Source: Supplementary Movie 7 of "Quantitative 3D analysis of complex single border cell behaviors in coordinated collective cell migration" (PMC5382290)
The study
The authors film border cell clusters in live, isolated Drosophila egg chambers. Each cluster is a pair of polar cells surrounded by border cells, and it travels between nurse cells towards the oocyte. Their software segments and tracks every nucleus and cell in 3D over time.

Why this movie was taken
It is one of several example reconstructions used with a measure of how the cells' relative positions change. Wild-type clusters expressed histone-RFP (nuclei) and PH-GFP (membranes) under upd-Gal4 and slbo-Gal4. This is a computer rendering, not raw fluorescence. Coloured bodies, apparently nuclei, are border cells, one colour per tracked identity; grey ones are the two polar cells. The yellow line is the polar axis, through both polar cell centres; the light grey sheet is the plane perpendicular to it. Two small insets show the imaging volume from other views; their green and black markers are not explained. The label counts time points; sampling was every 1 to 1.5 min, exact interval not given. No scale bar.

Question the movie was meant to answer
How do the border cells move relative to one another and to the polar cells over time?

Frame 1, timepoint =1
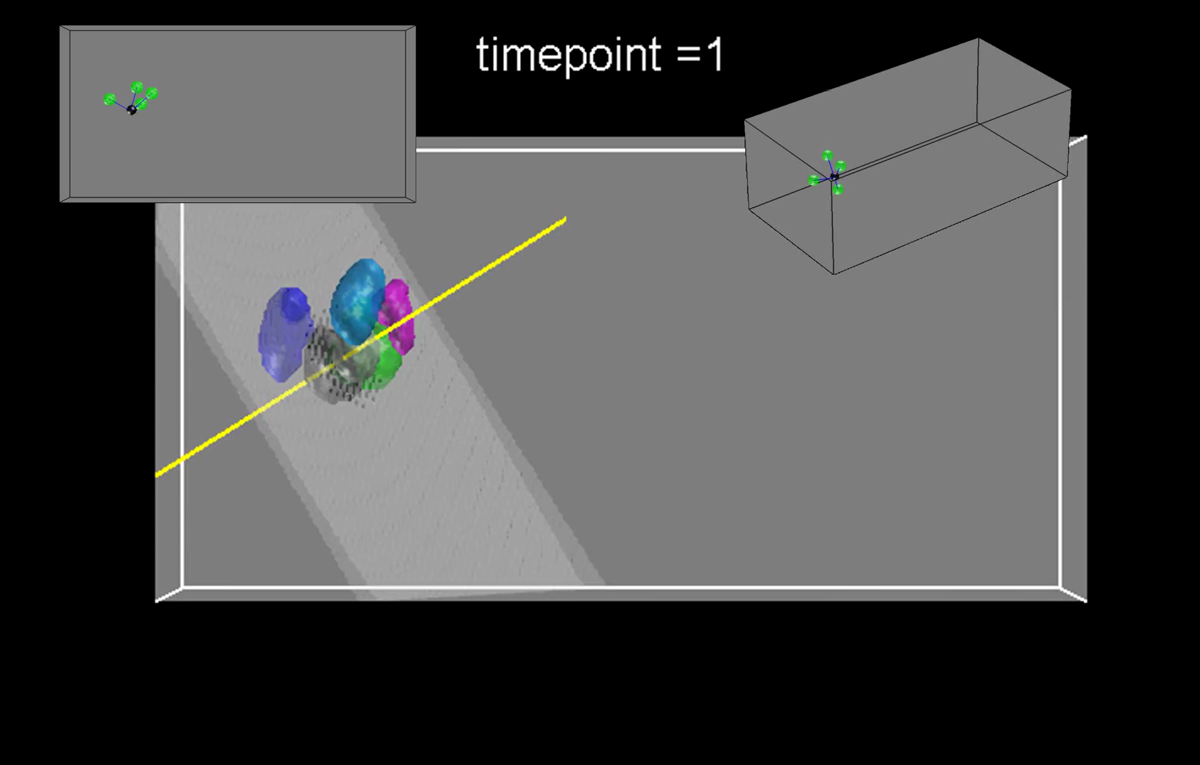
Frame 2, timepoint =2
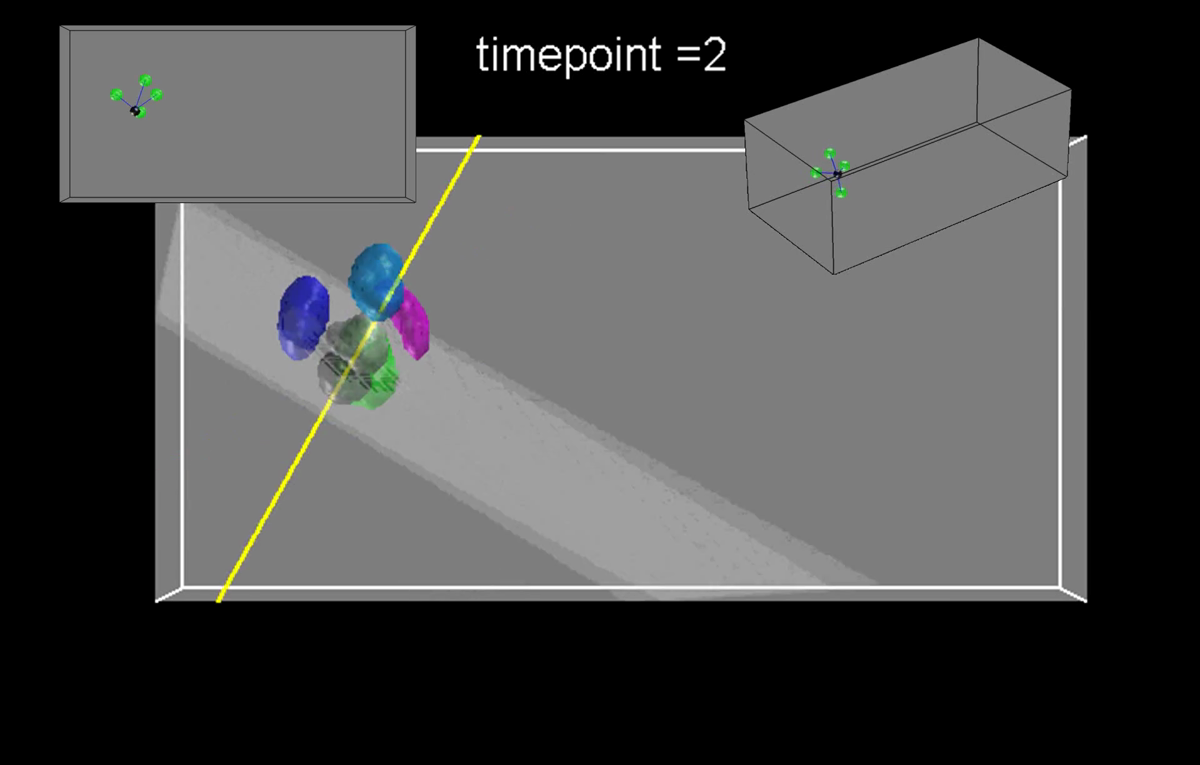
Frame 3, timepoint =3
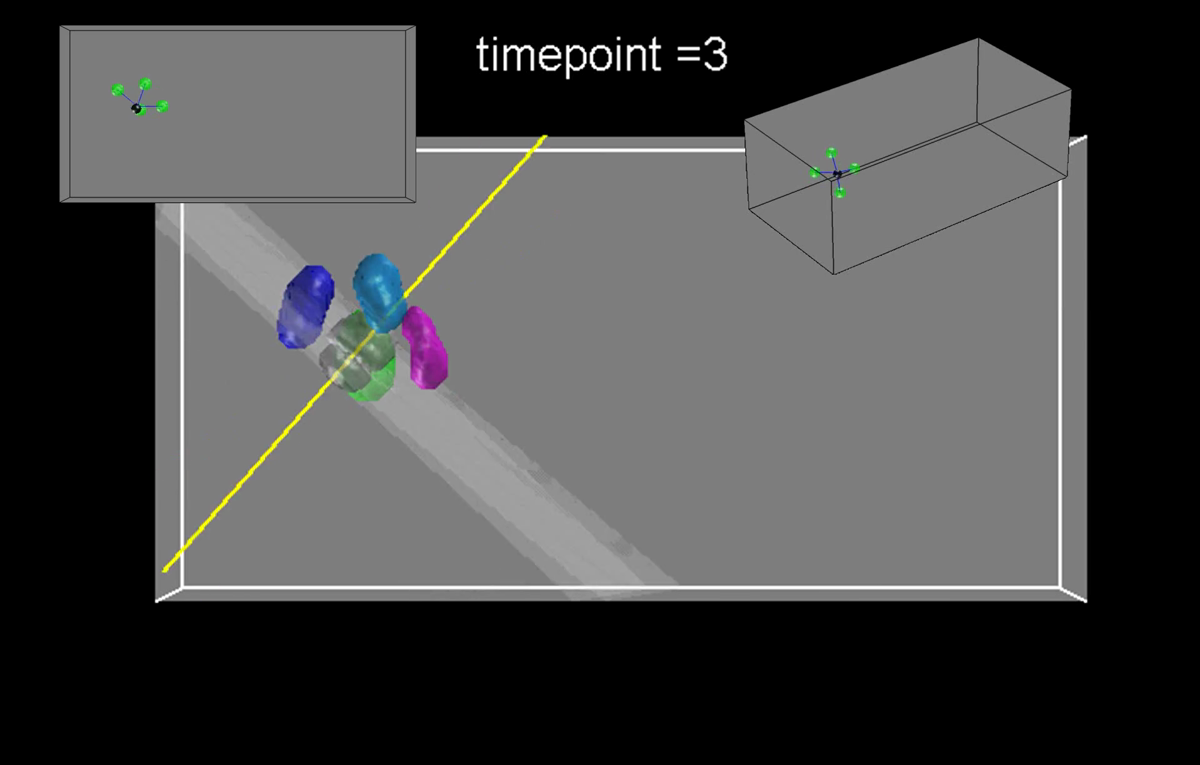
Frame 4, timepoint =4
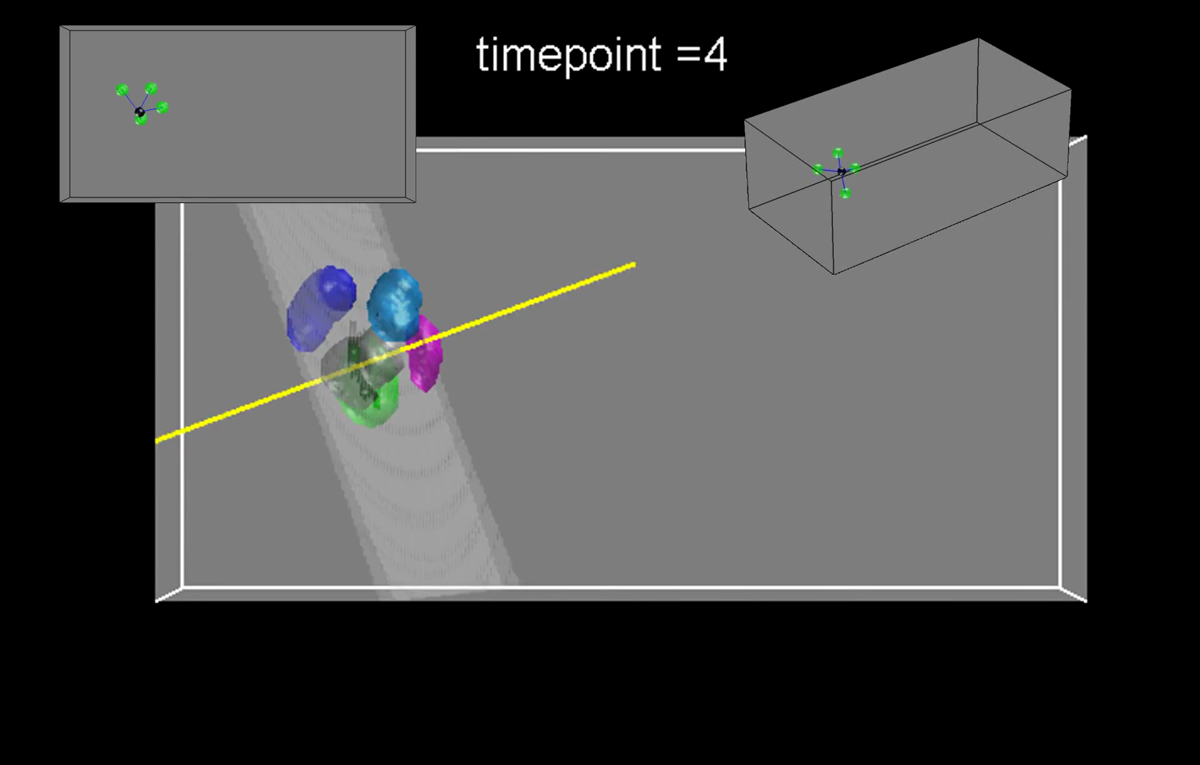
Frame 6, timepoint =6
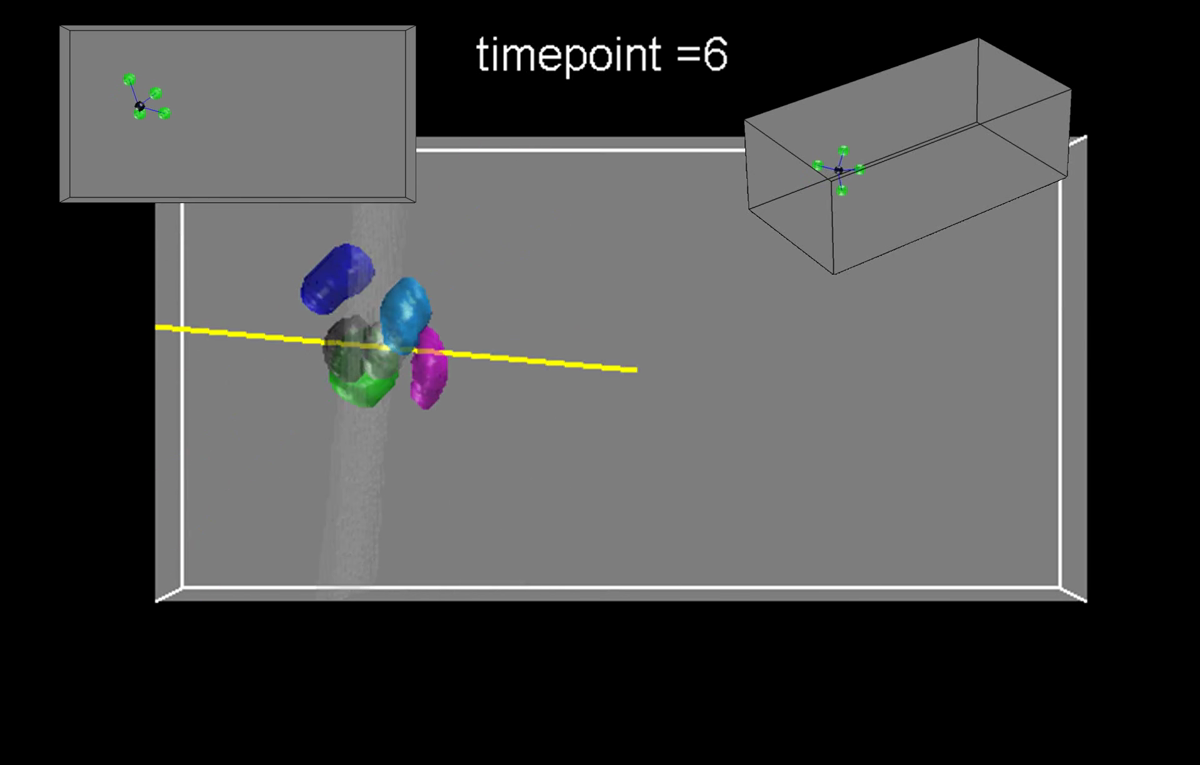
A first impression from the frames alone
All four border cells take the front position in turn as the ring turns, with no lasting neighbour exchange. Seen: the nucleus farthest toward the open space changes in a fixed series. The cell on the open side at the start is foremost until about 8. Its neighbour is foremost from about 9 to 15, the cell that began apart from the rest from about 16 to 29, and the fourth cell from about 31 to the end. The starting circular order is back by 23 and persists at 51. The hand-overs near 13-16 and 29-31 are near ties. Known: border cells can exchange leading and trailing positions and clusters can tumble. Inference: front turnover can be a carousel, in which one shared rotation brings each cell forward, without overtaking or a contest for leadership. Tenure is longest in the last cell, when turning fades and the cluster advances. The notes followed single swings but did not track front identity across the movie.

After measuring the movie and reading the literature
A tumbling cell cluster brings each cell forward
In one filmed cluster of migrating fly ovary cells, all four outer cells came in turn to the forward side, three of them while the cluster tumbled almost in place, and it then advanced with the fourth in front; taking turns at the front in this way was already known.

Border cells travel as a small cluster around two polar cells. The first reader noticed that in Movie 7 each of four border cells is in turn nearest the open side, and proposed a carousel: shared rotation changes the front cell without overtaking.

What could not be tested comes first. No depth is available after frame 32, only two rotating movies were measured and one reconstructed, and this movie shows no protrusions or Rac. Figs 1, 2, 5, 6 and the supplement's images stayed unopened when the call limit was reached.

The series is real in this one cluster: 4 of 4 cells, 3 hand-overs. By inset markers, not hidden by other nuclei, the front cell is magenta (1-9), cyan (10-16), blue (17-30), then green. The main panel agrees within one frame, and green stays ahead. Frames 16 and 31 are near ties. From 33 both insets replay frames 1-19, so I used them only through 32.

Shared rotation explains most of it. All 4 nuclei turn the same way by about 295-330 degrees, mostly by frame 37, and by eye the polar nuclei turn too. Rotating the reconstructed start rigidly predicts 3 of 3 hand-overs within one frame, 1 of 3 exactly. Its 29 of 31 correct front cells is weak evidence: keeping the previous front cell scores 28.

The rigid carousel fails. At 9-23 the shape departs by up to about half the cluster size, signed volume changes sign, and the first hand-over adjoins the largest distortion. Marker matching was ambiguous in 9 of 32 frames. Local slip may contribute to 1 of 3 hand-overs. By 32 the starting arrangement fits again.

The cluster moves about 37 pixels forward in frames 1-36 and 166 in 36-51, so 3 of 4 tenures occur while it is nearly stationary. 'Front' there means the side it later goes to. Which cell pulls is untested.

Elsewhere the clean series does not repeat: Movie 4, rotating, has all 5 cells in front at times but in 10 tenures with returns. Running Movie 8 keeps one front cell in 19 of 19 frames, Movie 3 in 38 of 40; they may be one cluster.

The idea is known. The source says rotation can take a leading cell to the rear or side and captions this movie as without exchange. PMC4395426 says cells take turns leading as the cluster rotates. Only the frame-by-frame series remains.

Verdict: observation confirmed; rotation likely the main cause here (0.75), rigid carousel not supported, leadership untested, behaviour already known.

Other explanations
1. Single-cell overtaking or neighbour exchange. For: projected cyan-magenta swap at 9-13 and a large shape change, bearing on 1 of 3 hand-overs. Against: common rotation, order restored, authors present the movie as without exchange (Fig. 4b). About 0.15 as main cause; about 0.4 that it contributes to the first hand-over.
2. Occlusion bias in centroids. Against, to frame 32: inset markers give the same series within one frame. After 32 unchecked, but green is well clear. Below 0.05.
3. Tracking identity errors. Mostly smooth tracks argue against; raw data needed. About 0.05.
4. Sample rotation or drift. Nurse cells are not shown, so not excluded. About 0.05.
5. Contest for leadership set by guidance signals: not testable here.

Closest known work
Nearest: PMC4395426 (opened, passages): the border cell cluster rotates or rocks in vivo 'with different cells taking turns as the leading cell', citing Prasad & Montell 2007 and Bianco et al. 2007 (neither opened); its 3D model gives position switching. Same: turn-taking by tumbling. Left as new: only a frame-by-frame series for one cluster, with 3 of 4 tenures before the advance.
PMC5382290, the source (opened, passages): states the same mechanism; front identity not plotted in what was read.
PMC8129793 (opened, passages): quantifies tumbling; early tumbling rises in nonstop mutants, with poor advance; no ordered turnover seen.
PMC9556596 (opened, passages): Rac1 pools in leader cells; bears on functional leadership, not rotation.

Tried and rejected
Insets as a 3D source after 32: rejected, they loop. Signed volume as a swap test: it changes sign at frames 5 and 28; I read this as ring folding, but it counts against a rigid ring and cannot settle the question. Seven of eight inset-axis assignments gave rms 3.8-6.1 px and were rejected for the one at 0.57 px. Front-cell accuracy as the main evidence: dropped, since persistence scores the same 28/31; hand-over timing used instead. Movie 4 used overlapping whole-cell colours, so its series is rough. One call failed on a marker count and was rerun (25, 29); a check had no content.

